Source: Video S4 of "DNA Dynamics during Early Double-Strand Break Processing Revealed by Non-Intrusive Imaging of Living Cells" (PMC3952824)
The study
The authors label chosen DNA sites in living budding yeast (Saccharomyces cerevisiae) with fluorescent ParB proteins, which gather on a short inserted sequence (INT) to form a visible spot. They use this to follow DNA near a single break that the HO endonuclease, induced by galactose, makes at the MAT locus on chromosome III.

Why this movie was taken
It is an example of the live streams used to track the INT2 site, here in a wild-type cell with the locus uncut. The methods say controls were kept in medium without galactose. The signal, shown in grey, is ParB2-GFP; its focus marks INT2, inserted 3.4 kb from the HO cut site. Single panel, one optical plane (2D), spinning-disk confocal, 30°C. The file has 50 frames, matching the stated stacks of 50 frames of 200 ms (about 10 s if continuous); no clock is printed. Scale bar 2 µm.

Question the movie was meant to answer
How does the tagged site beside the MAT locus move, over seconds, in a wild-type cell in which that locus has not been cut?

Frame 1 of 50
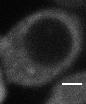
This haploid-type budding yeast nucleus carries chromosome III with its MAT locus intact: without galactose, HO endonuclease should not be made, so no break is expected. ParB2-GFP molecules bind the INT2 sequence 3.4 kb from the HO site and, as known from other work, spread onto neighbouring DNA through ParB-ParB contacts, building a focus without a long repeat array. Unbound ParB2-GFP remains diffuse, and here it fills the cytoplasm, which is squeezed into a thin rim around a large vacuole, roughly 4 to 5 µm wide, that excludes the protein.

The vacuole leaves the thicker cytoplasm on one side of the cell, where the nucleus probably sits, although no envelope marker shows its boundary. A faint concentration of ParB2-GFP lies there, close to the vacuole, and is the best candidate for INT2. It barely exceeds the surrounding pool, so later frames must confirm it; the locus may also lie partly outside this single optical plane.

In other yeast studies, chromatin jiggles under thermal and ATP-dependent forces, while chain connectivity, centromere attachment to the spindle pole body and telomere anchoring confine it. The movie will probe that baseline motion, against which movement near a cut can be compared. One frame cannot yet show any movement.

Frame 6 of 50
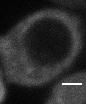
INT2 stays in one small neighbourhood beside the vacuole for about a second, as expected if chromatin is jiggling on the spot rather than travelling. The faint ParB2-GFP concentration suspected earlier is now a convincing focus: it sharpens in frame 2, returns in frame 5 after nearly fading in frame 4, and remains as a weak smear in frame 6. Its centre shifts by only about 0.1 to 0.2 µm, close to the uncertainty for so dim a spot.

The fading and recovery take a few hundred milliseconds. ParB2 probably did not fall off and reassemble within that time; more likely the locus drifted slightly above or below the focal plane, though noise and compression also blur so weak a signal. A 2D record misses that axial part of the motion.

The vacuole and cell outline hold still, so movement of the whole cell contributes little. Whether the nucleus itself shifts cannot be judged without an envelope marker.

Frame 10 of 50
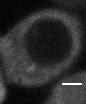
INT2 keeps jiggling within the same small patch of nucleus beside the vacuole, and its ParB2-GFP complex now stays visible from frame 7 to frame 10. Because the focus recovers so quickly at nearly the same place, the earlier fading more likely came from axial drift or noise than from ParB2 leaving the DNA.

Successive positions differ by roughly 0.1 to 0.2 µm with some reversal of direction, and the net shift toward the vacuole is only about 0.2 µm, too small to call directed. MAT lies on the right arm of chromosome III, roughly 80 to 90 kb from the centromere and more than 100 kb from the right telomere, so those anchors should restrain it only loosely. A polymer model tested on chromosome III likewise finds that telomere tethering mainly positions genes within about 10 kb of the end [PMC4096926]. Drag and connectivity along the chromatin chain probably do much of the confining over a second.

The focus looks stretched in frame 10. INT2 may have moved during the exposure, but compression can distort so faint a spot, and nothing here shows two separated sister loci.

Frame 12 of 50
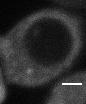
INT2 swings back away from the vacuole and deeper into the thick cytoplasmic side. The ParB2-GFP focus barely shifts in frame 11, by under 0.1 µm, then jumps nearly 0.3 µm in the single 200 ms interval before frame 12. This more than cancels its earlier drift toward the vacuole, leaving it about 0.1 µm farther out than before that drift. Random motion can give such a step, with the chromatin chain's elasticity and the dense, viscous nucleoplasm tending to pull a segment back after each displacement, although one large step is too little to show a restoring pull. The jump is several times the localization error, roughly 0.03 to 0.05 µm for a focus this bright, so most of it is real movement.

The stretched shape of frame 10 gives way to a single compact focus in frame 12, which favours brief motion blur or compression over two separating sister loci. ParB2 remains assembled on the DNA throughout.

The vacuole and cell edge stay put, so the whole cell did not carry the locus. A slight shift or rotation of the nucleus could still contribute.

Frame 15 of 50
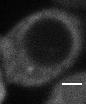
INT2 reverses again, so its motion still looks like a tethered chromatin segment wandering around a preferred position rather than being transported. The ParB2-GFP focus first moves slightly farther from the vacuole in frame 13, by about 0.1 µm, then returns toward it through frames 14 and 15, covering roughly 0.3 µm in 0.4 s. Net displacement since frame 12 is only about 0.24 µm, because the steps partly cancel. The return is several times larger than the localization error, so this second turn is real movement. It adds modest support to the idea of elastic restoring forces, though an unrestrained random walk also reverses often.

In frame 14 the focus is dimmer and drawn out roughly along its path, probably from movement during the exposure or from noise. It is compact again by frame 15. ParB2 binds double-stranded DNA, so its persistence fits an intact INT2 duplex, as expected without HO induction, although three seconds is too short to test this. The vacuole and cell edge remain still.

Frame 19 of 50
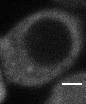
INT2 ends almost where it began, as expected of a chromatin segment held by its neighbours along the chain. The ParB2-GFP focus barely moves in frame 16, shifts about 0.1 µm in frame 17, swings back about 0.2 µm in frame 18, then nearly settles in frame 19, leaving a net displacement below 0.1 µm after 0.8 s. The swing in frame 18 is as large as some earlier steps and well beyond localization error, so the locus is still moving; what differs is that the steps cancel. A confined random walk includes such stretches by chance, so there is no need to propose a new tether. The smallest shifts, in frames 16 and 19, are within error.

The focus is streaky in frame 16, compact and brighter in frames 17 and 18, then dimmer and broader in frame 19. Slight axial drift of INT2 probably contributes, along with noise and compression; steady bleaching or ParB2 loss would not produce the intervening recovery. The vacuole and cell edge remain still.

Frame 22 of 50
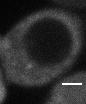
INT2 shifts toward the vacuole again, then slides along that side, so the chromatin segment keeps exploring its patch without settling into a direction. Its ParB2-GFP focus moves about 0.2 µm toward the vacuole by frame 20, steps sideways by nearly as much in frame 21, and barely moves in frame 22. The net shift is about 0.25 µm in 0.6 s, so the quiet stretch before was probably a chance lull rather than a tighter tether.

The nuclear envelope must lie between INT2 and the vacuole, so this side of the locus's range may be limited by the nuclear edge as well as by the chain. That is a guess, because the envelope is unmarked and the locus could sit above or below the part of the nucleus nearest the vacuole.

The focus is compact in frame 20, dim and broad in frame 21, and sharp again in frame 22, again favouring slight defocus or noise over ParB2 loss. The vacuole and cell edge stay still.

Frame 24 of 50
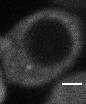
INT2 stays near the side of its patch facing the vacuole and moves little. The ParB2-GFP focus steps back from the vacuole by a little over 0.1 µm in frame 23, then shifts less than 0.1 µm in frame 24, ending roughly 0.1 µm farther from the vacuole, a net shift only slightly larger than the localization error. A slow spell this short is expected when a chromatin segment is buffeted at random in a viscous nucleoplasm. It does not require binding to the envelope, and 0.4 s near this edge neither supports nor excludes the earlier guess that the nuclear boundary limits the locus there.

The focus is drawn out obliquely in frame 23, then brighter and compact in frame 24, while the diffuse pool changes little. INT2 has probably moved closer to the focal plane, so more of the light from the same ParB2 assembly is collected. Rapid loading of extra ParB2 is possible but less likely, given the earlier fluctuations. The single compact focus still shows no separated sister loci.

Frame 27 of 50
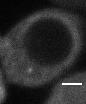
INT2 leaves its slow spell near the vacuole in one larger hop, so it was not held there lastingly. Its ParB2-GFP focus shifts by only about 0.05 to 0.12 µm in each of frames 25 and 26, then moves nearly 0.3 µm in frame 27, toward the outer cell edge. Because the vacuole is round, this carries the locus mostly along the vacuole's flank and only about 0.13 µm farther from it. Stable binding to the nuclear envelope would not readily allow this; a loosely held chromatin segment would. Small steps mixed with an occasional larger one are expected of random motion, and one hop gives no reason to invoke motor-driven transport.

The vacuole and cell edge barely move, so the cell did not carry the locus, though an unseen shift or rotation of the nucleus could have contributed. The focus broadens and dims slightly in frame 26, then becomes small and sharp in frame 27. That change probably reflects slight axial motion or noise, with ParB2 still assembled on a single locus.

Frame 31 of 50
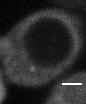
INT2 stays nearly in place after its outward hop, then swings in close to the vacuole at a new spot farther along its flank. The ParB2-GFP focus shifts by less than 0.1 µm per frame through frame 30, about what localization error allows, then moves about 0.3 µm in frame 31. That step restores its closeness to the vacuole, but it runs roughly at right angles to the hop of frame 27 and does not undo it: the locus ends about 0.4 µm from where it stood in frame 26. A loosely tethered chromatin segment should wander like this, displaced by thermal and ATP-dependent forces and free to approach the vacuole side at different places. Two large steps at right angles with a pause between them show no lasting direction, and they give little evidence for a restoring pull in this interval.

The focus spreads obliquely in frames 28 and 29, tightens in frame 30, and is rounder, slightly broader and dimmer in frame 31. INT2 probably drifted slightly out of focus as it moved sideways, although noise could contribute. The vacuole and cell edge remain essentially still, but an unseen nuclear shift could still have carried the locus.

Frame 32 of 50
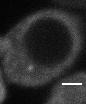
INT2 takes another fairly large step, this time sliding back along the vacuole's flank rather than toward or away from it, so the locus keeps exploring its patch in different directions. The ParB2-GFP focus shifts by about 0.24 µm in one 200 ms interval while its distance from the vacuole hardly changes. The slide more than cancels the sideways part of the step in frame 31 but keeps the closeness to the vacuole. Two consecutive steps of this size are compatible with chance in a loosely restrained chromatin segment, and both are several times the localization error.

The focus is about a third brighter, with no comparable change in the diffuse pool. This rapid recovery supports the earlier reading that INT2 had slipped slightly out of focus, with ParB2 still assembled on the DNA, although noise and compression may exaggerate the contrast. The vacuole and cell edge stay still, so the whole cell did not carry the locus; a small rotation of the unmarked nucleus remains possible.

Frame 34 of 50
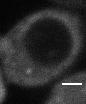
INT2 moves away from the vacuole, back into the thick side of the cell, so the chromatin segment is again crossing its patch rather than staying at the edge facing the vacuole. Its ParB2-GFP focus shifts by about 0.15 µm in frame 33 and nearly 0.3 µm in frame 34, for a net shift of just under 0.4 µm in 0.4 s. The two steps point in broadly the same direction, but such short runs arise by chance in random motion, and localization error adds to each. A restoring pull from neighbouring chromatin could contribute; these two steps do not require directed transport.

The focus is smooth and compact in frame 33, then looks internally striped in frame 34. Similar striping in the surrounding diffuse pool points to compression rather than separating sister loci. ParB2 remains assembled on INT2, and the vacuole and cell edge barely move, although the unmarked nucleus could have shifted slightly.

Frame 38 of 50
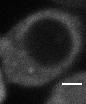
INT2 runs out its excursion away from the vacuole, then turns back, so the two aligned steps before were not the start of directed travel. The ParB2-GFP focus moves only about 0.1 µm farther away in frame 35 and barely shifts in frame 36. It then swings roughly 0.2 µm toward the vacuole in frame 37 and another 0.15 µm in frame 38, leaving a net return of about 0.25 µm after 0.8 s. The swing is too large to be localization error. Neighbouring chromatin may be drawing the segment back, although random reversal could produce the same path.

The focus is drawn out in frame 37 roughly along this return, as movement during the exposure would do, then is dimmer and rounder in frame 38. INT2 has probably drifted slightly out of focus; some bleaching could contribute. A single ParB2 assembly persists on the DNA, and the vacuole and cell edge barely move.

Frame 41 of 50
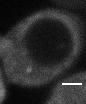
INT2 makes one quick sidestep and then slows, ending about 0.1 µm farther from the vacuole than it began, so the chromatin segment is still shuffling within its patch. The ParB2-GFP focus moves roughly 0.24 µm in frame 39, partly away from the vacuole and partly along its flank. It barely shifts in frame 40, then moves about 0.15 µm back toward the vacuole in frame 41. The net shift is about 0.2 µm in 0.6 s, small but larger than localization error. Partial cancellation again fits a loosely tethered segment, but chance can explain it.

The focus tightens in frame 39, weakens slightly in frame 40 and is bright again in frame 41, so bleaching is unlikely to have caused most of the dimming in frame 38; slight defocus or noise fits better. Its elongated, split look in frame 41 matches striping in the surrounding pool, so it is no evidence of separating sister loci. The vacuole and cell edge barely move.

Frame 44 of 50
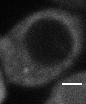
INT2 nearly pauses and then slips away from the vacuole, partly along its flank, so the chromatin segment is again wandering into the thicker side of the cell. Its ParB2-GFP focus shifts by less than 0.1 µm in each of frames 42 and 43, close to localization error, then by about 0.2 µm in frame 44. The net shift is a little under 0.3 µm in 0.6 s, similar in size to earlier excursions that reversed. A slow spell followed by a larger step needs no release from a binding site; random buffeting of a loosely held chain can produce it.

The focus is a single bright spot in frame 42, which strengthens the view that its split look in frame 41 was compression rather than separating sister loci. It then stretches slightly in frame 43 and is smaller and dimmer in frame 44, probably from slight defocus or noise, although some bleaching cannot be excluded. The vacuole and cell edge barely move, but a small shift of the unmarked nucleus remains possible.

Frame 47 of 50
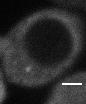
INT2 turns back toward the vacuole and then nearly settles, so its slip into the thicker side of the cell was another short excursion. The ParB2-GFP focus moves about 0.15 to 0.2 µm toward the vacuole in frame 45 and a little over 0.1 µm in frame 46, partly along the vacuole's flank. It shifts by less than 0.1 µm in frame 47, within localization error. The net return is about 0.2 µm in 0.6 s, reversing much of the previous outward step. Neighbouring chromatin may have drawn the segment back, but chance reversal would look the same.

The focus is broader and brighter in frame 45, striped along with its surroundings in frame 46, and compact and bright in frame 47. This recovery makes bleaching an unlikely main cause of the dimming in frame 44; slight defocus or noise fits better. A single ParB2 assembly remains on the DNA, and the vacuole and cell edge barely move, although a small nuclear shift remains possible.

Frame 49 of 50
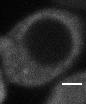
INT2 slips away from the vacuole again, into the thicker side of the cell, so the brief settling before was only a lull in its random motion. The ParB2-GFP focus shifts by about 0.1 µm in frame 48, then by roughly 0.25 µm in frame 49, leaving a net outward shift of about 0.35 µm in 0.4 s. This takes the locus to its farthest point from the vacuole so far, about 0.1 µm beyond its previous excursions. The last step is less precisely measured because the focus becomes faint and smeared, but it still exceeds the localization error, and its size matches earlier steps that turned back.

The dimming is abrupt, whereas the diffuse pool changes little, so slight axial drift of INT2 or noise explains it better than gradual bleaching; without a recovery, ParB2 loss cannot be strictly excluded. The vacuole and cell edge barely move. After nearly ten seconds, if recording was continuous, the locus has shown repeated short excursions without sustained travel, fitting loosely constrained chromatin, although an unseen nuclear shift could contribute.

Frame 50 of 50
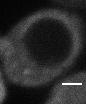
INT2 barely moves in the final step, staying in the thicker side of the cell: its ParB2-GFP focus shifts by only about 0.1 µm, almost all sideways, which is close to the localization error for so dim a spot. The movie therefore ends before showing whether the last outward excursion reverses.

The focus is slightly broader than in frame 49 but no brighter, so the dimming persists. ParB2 still forms a recognisable assembly on INT2. Slight defocus, noise or some bleaching fits the dimming best, since fainter spells before it recovered, but here no recovery rules out partial loss of the protein.

Over the whole record, the uncut locus makes frequent steps of up to about 0.3 µm that often cancel, roaming over about 0.6 by 0.7 µm while the cell stays still. It spreads less over two seconds than the same steps taken in random order usually would, so the reversals are more than the chance turns of a free walk. This fits a chromatin segment agitated by thermal and ATP-dependent forces and restrained by its chain; in other yeast cells too, MAT kept to a small region of the nucleus over 100 s [PMC4552938]. One short 2D track without a nuclear reference cannot measure that confinement; many tracks would be needed, as would cut cells for comparison.

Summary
ParB2-GFP binds INT2 and is known to spread onto neighbouring DNA, marking one chromatin segment 3.4 kb from the uncut HO site. Unbound ParB2-GFP fills the cytoplasm around a large vacuole. The focus is faint at 0 s, becomes convincing within the first second, and then remains traceable on the thick side of the cell to 9.8 s (times assume continuous recording).

INT2 jiggles and repeatedly reverses. It moves away from the vacuole and back at about 2.0–2.8 s and has no net movement until 3.6 s. At 5.2 s it hops toward the outer cell edge, and at 6.0 s it swings in close to the vacuole again, but at a different place along its flank. It makes a longer excursion at 6.4–6.8 s that partly reverses by 7.4 s, then ends on another outward slip at 9.6 s, its farthest from the vacuole. Steps reach about 0.3 µm (median about 0.12 µm), and the explored patch spans about 0.6 by 0.7 µm.

Thermal and ATP-dependent forces probably drive this motion, while chain connectivity and a viscous nucleoplasm restrain it. The vacuole and cell edge barely move.

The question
Largely, for this one cell. Over about ten seconds, the uncut locus makes frequent small steps in changing directions and shows no sustained travel. Frames 10–15 show an outward move and return; frames 27–31 show a hop, a pause and a swing in a new direction; frames 32–38 show the longer excursion and its partial reversal. Localization error is roughly 0.03 to 0.05 µm for most frames, so most of this motion is real. The mean squared displacement rises from about 0.025 µm² at 0.2 s to only about 0.08 µm² at 2 s, around 40% of what the same steps in random order typically give (about 1% of random orders give as little). Reversals are therefore commoner than in a free walk, as expected of confined chromatin; other work also finds MAT restricted to a small region of the nucleus [PMC4552938].

The movie cannot measure the confinement or say what causes it. Axial motion is lost, and without a nuclear marker nuclear movement cannot be subtracted. The focus also ends roughly 0.5 µm from its start, with the last excursion unresolved. The study's example of a cut cell shows displacements of similar size over these times, but one cell of each kind cannot decide whether cutting changes the motion; many tracks are needed.

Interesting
First, ParB2-GFP may be slightly less concentrated in the nucleus than in the cytoplasm. Averaged over the movie, the area around INT2 is about 15% dimmer than the cytoplasm along the outer cell edge, and in the study's uncut yku70 example the focus lies in a more clearly dimmer area. Slow entry or retention could cause this; out-of-focus cytoplasm would mask part of it. My confidence that the dim area is the nucleus is low to moderate. A nuclear-pore marker, 3D imaging and nuclear photobleaching would test this.

Second, INT2 stays close to a very large vacuole. The vacuole may press on the nucleus, limiting the locus's range, or the closeness may be chance. My confidence is low. Label the vacuole membrane, nuclear envelope and Nvj1, a tether of nucleus–vacuole junctions [PMC7610967], then compare INT2 motion in cells with large and fragmented vacuoles.

Third, the focus dims and recovers within a few hundred milliseconds (frames 4–5, 31–32 and 38–41), although the dimming in frames 49–50 has not recovered when the movie ends. Axial chromatin motion is the likeliest biological cause, with noise contributing; ParB2 exchange is less likely. I am moderately confident. Fast two-plane imaging would detect axial motion, and photobleaching the focus would measure ParB2 turnover.

